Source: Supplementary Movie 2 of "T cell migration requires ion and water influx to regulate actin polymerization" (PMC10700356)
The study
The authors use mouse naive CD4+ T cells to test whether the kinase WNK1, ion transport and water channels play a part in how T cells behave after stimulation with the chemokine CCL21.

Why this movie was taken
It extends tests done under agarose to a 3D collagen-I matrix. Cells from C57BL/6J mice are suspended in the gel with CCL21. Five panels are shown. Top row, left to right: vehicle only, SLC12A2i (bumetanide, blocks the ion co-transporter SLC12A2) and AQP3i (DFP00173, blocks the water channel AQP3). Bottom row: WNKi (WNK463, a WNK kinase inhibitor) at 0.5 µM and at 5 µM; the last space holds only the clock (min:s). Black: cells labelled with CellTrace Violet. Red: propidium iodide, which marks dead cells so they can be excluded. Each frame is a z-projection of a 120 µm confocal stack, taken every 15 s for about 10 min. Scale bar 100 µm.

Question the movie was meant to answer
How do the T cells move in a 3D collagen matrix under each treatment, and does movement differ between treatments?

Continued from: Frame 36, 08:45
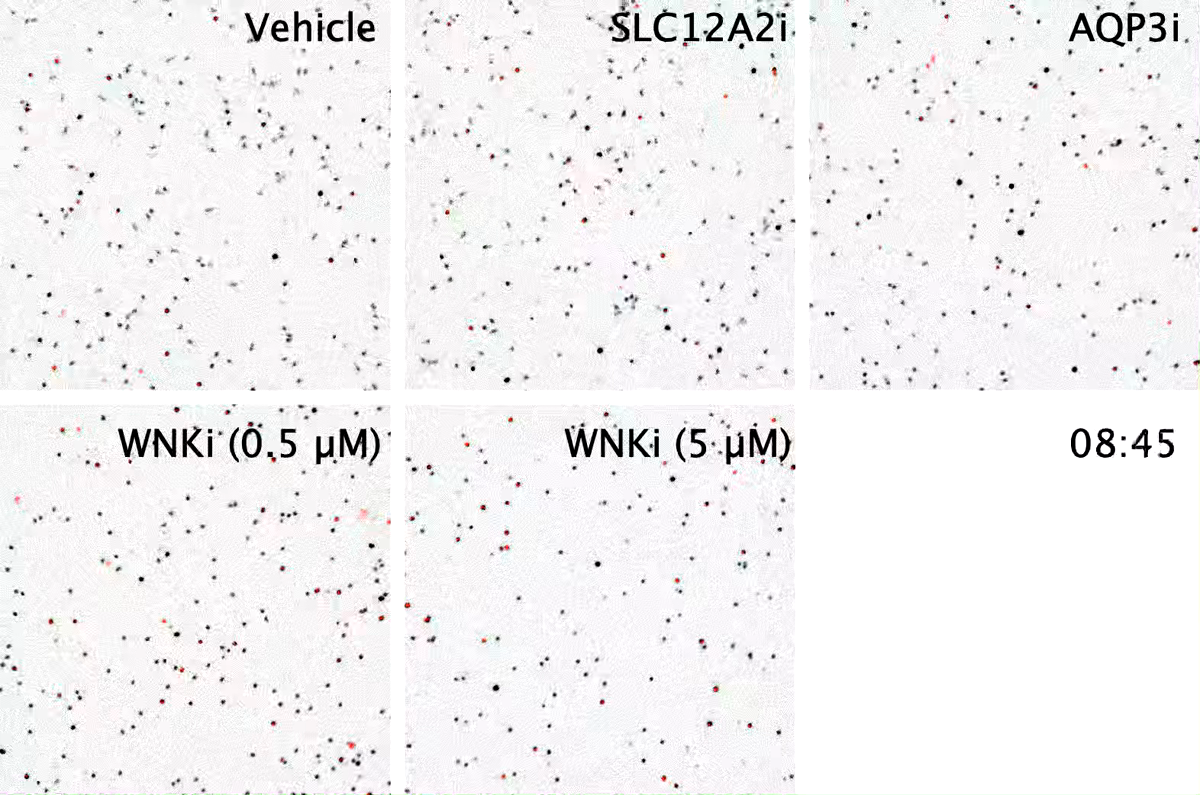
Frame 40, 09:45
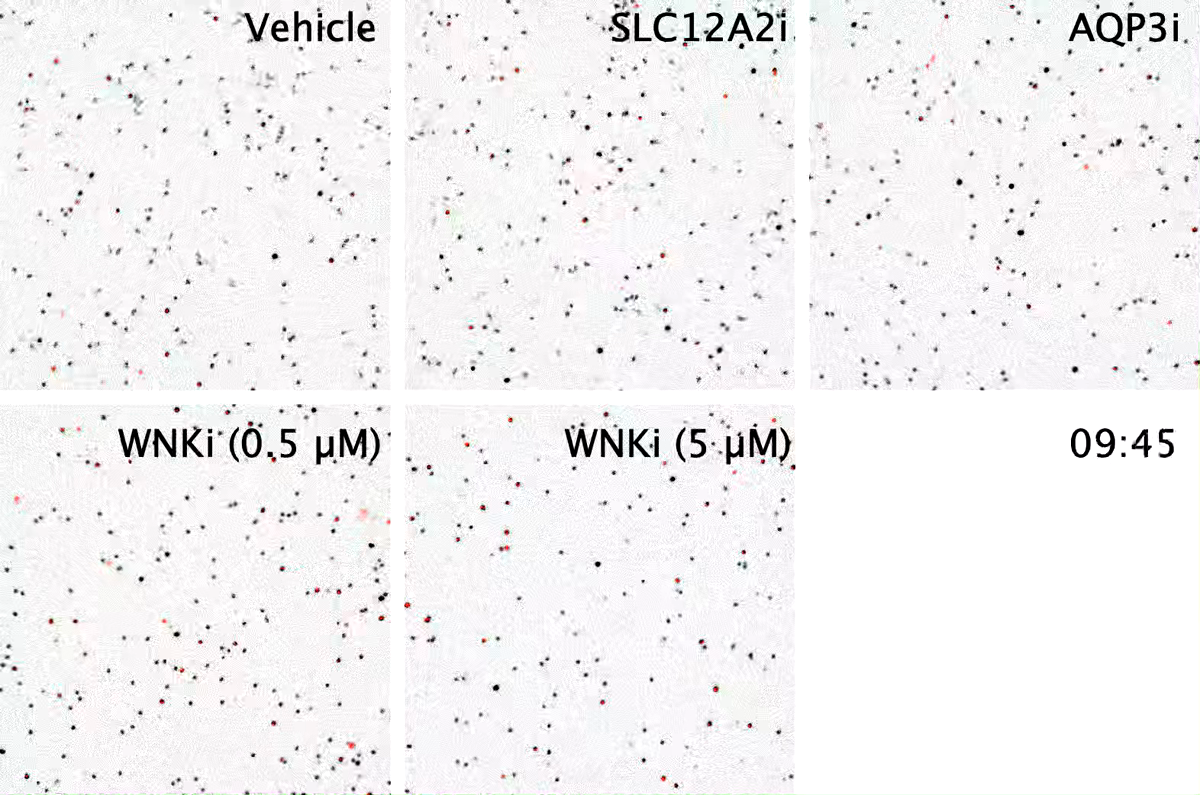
Vehicle T cells are still migrating near the end of the recording: about half shift by half a cell length or more in the last minute, as in earlier intervals, so CCL21-driven motility has lasted almost ten minutes without an obvious slowdown. Somewhat fewer SLC12A2i cells do so, about two in five. AQP3i cells nearly all keep their arrangement, with only a few per cent shifting visibly.

WNK-inhibited cells remain in place at both doses, and propidium iodide labelling is steady. At 5 µM no followed live cell has wandered more than 5 µm, whereas at 0.5 µM about one in twelve has crept that far or further. The lower dose therefore probably blocks most, but not quite all, of the WNK activity that migration needs. WNK463 inhibits the whole WNK family, but WNK1 is reported to be the only member expressed in T cells (PMC11845700), so WNK1 is the likely target.

WNK inhibition arrests cells far more fully than SLC12A2 block, as expected if WNK controls several ion routes or other targets, though incomplete block by bumetanide is an alternative. AQP3i comes close to the WNK effect, which supports a role for water entry, but swelling and actin growth at the front remain unseen.

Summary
CCL21, acting through CCR7, makes naive T cells crawl through collagen; in other work, actin extends the front and myosin retracts the rear. The idea tested is that WNK1-driven ion import through SLC12A2, followed by water entry through AQP3, helps the front extend. Vehicle cells were already crawling by 01:15, and in each interval to 09:45 about half shifted by at least half a cell length, in varied directions and without an obvious slowdown, at about 4 µm/min. About a quarter of the live vehicle cells followed stayed put. SLC12A2i cells were only mildly slower, about 3 µm/min. AQP3i cells were strongly restrained from the first minute: fewer than one in ten shifted that far in any interval. WNK-inhibited cells stayed nearly fixed throughout, with no recovery. About a third of vehicle cells were elongated, and these travelled most; WNK-inhibited cells were mostly round. Propidium iodide labelling appeared in the inhibitor gels during the first 15 to 45 s, probably a display effect, and then stayed roughly steady, so spreading death does not explain the arrest.

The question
Largely answered for these gels. Movement differs clearly between treatments. Over the recording about 70% of vehicle and 60% of SLC12A2i cells strayed more than 10 µm from where they began, against about 17% under AQP3i, 2% at 0.5 µM WNKi and none at 5 µM. SLC12A2i therefore lies close to vehicle and AQP3i close to WNK inhibition. Comparing 00:15 with 02:30 already shows this: 70% of vehicle positions are vacated but only about a fifth of AQP3i and under a tenth of WNKi positions. Movement in depth is hidden by the projection, so speeds are minimum values. The movie supports a need for WNK activity and suggests roles for ion and water entry. It cannot show swelling or actin growth, and single gels leave variation between preparations open.

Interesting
1. A quarter of live vehicle cells never leave their places, and they are mostly densely labelled: about 40% of the densest third stray beyond 10 µm, against over 80% of the rest. They may be unpolarised, low in CCR7, trapped or harmed by dye; motion blur may also make movers look paler. The split is fairly sure, its cause unknown. Test by sorting cells on dye level and CCR7, then tracking them.

2. AQP3i restrains cells far more than SLC12A2i. Other importers may still draw in water, or AQP3 may also matter by carrying hydrogen peroxide, which has been reported to be needed for chemokine-dependent T-cell migration (PMC4863152). The difference between these gels is sure; its cause is not. Test with AQP3-deficient cells, a peroxide sensor, swelling measurements and combined ion-transport inhibitors.

3. Both WNKi doses nearly arrest cells, but a few still creep at 0.5 µM and none at 5 µM. WNK may be almost fully blocked at 0.5 µM. Propidium iodide marks about 16% of cells at 0.5 µM and 20% at 5 µM, against about 8% in the other gels, so some toxicity or a difference in preparation is possible at both doses. I am fairly sure of the first and unsure of the second. Test lower doses, OXSR1 phosphorylation, washout recovery, rescue in hypo-osmotic medium (partial rescue is reported, PMC13760500) and viability by flow cytometry.

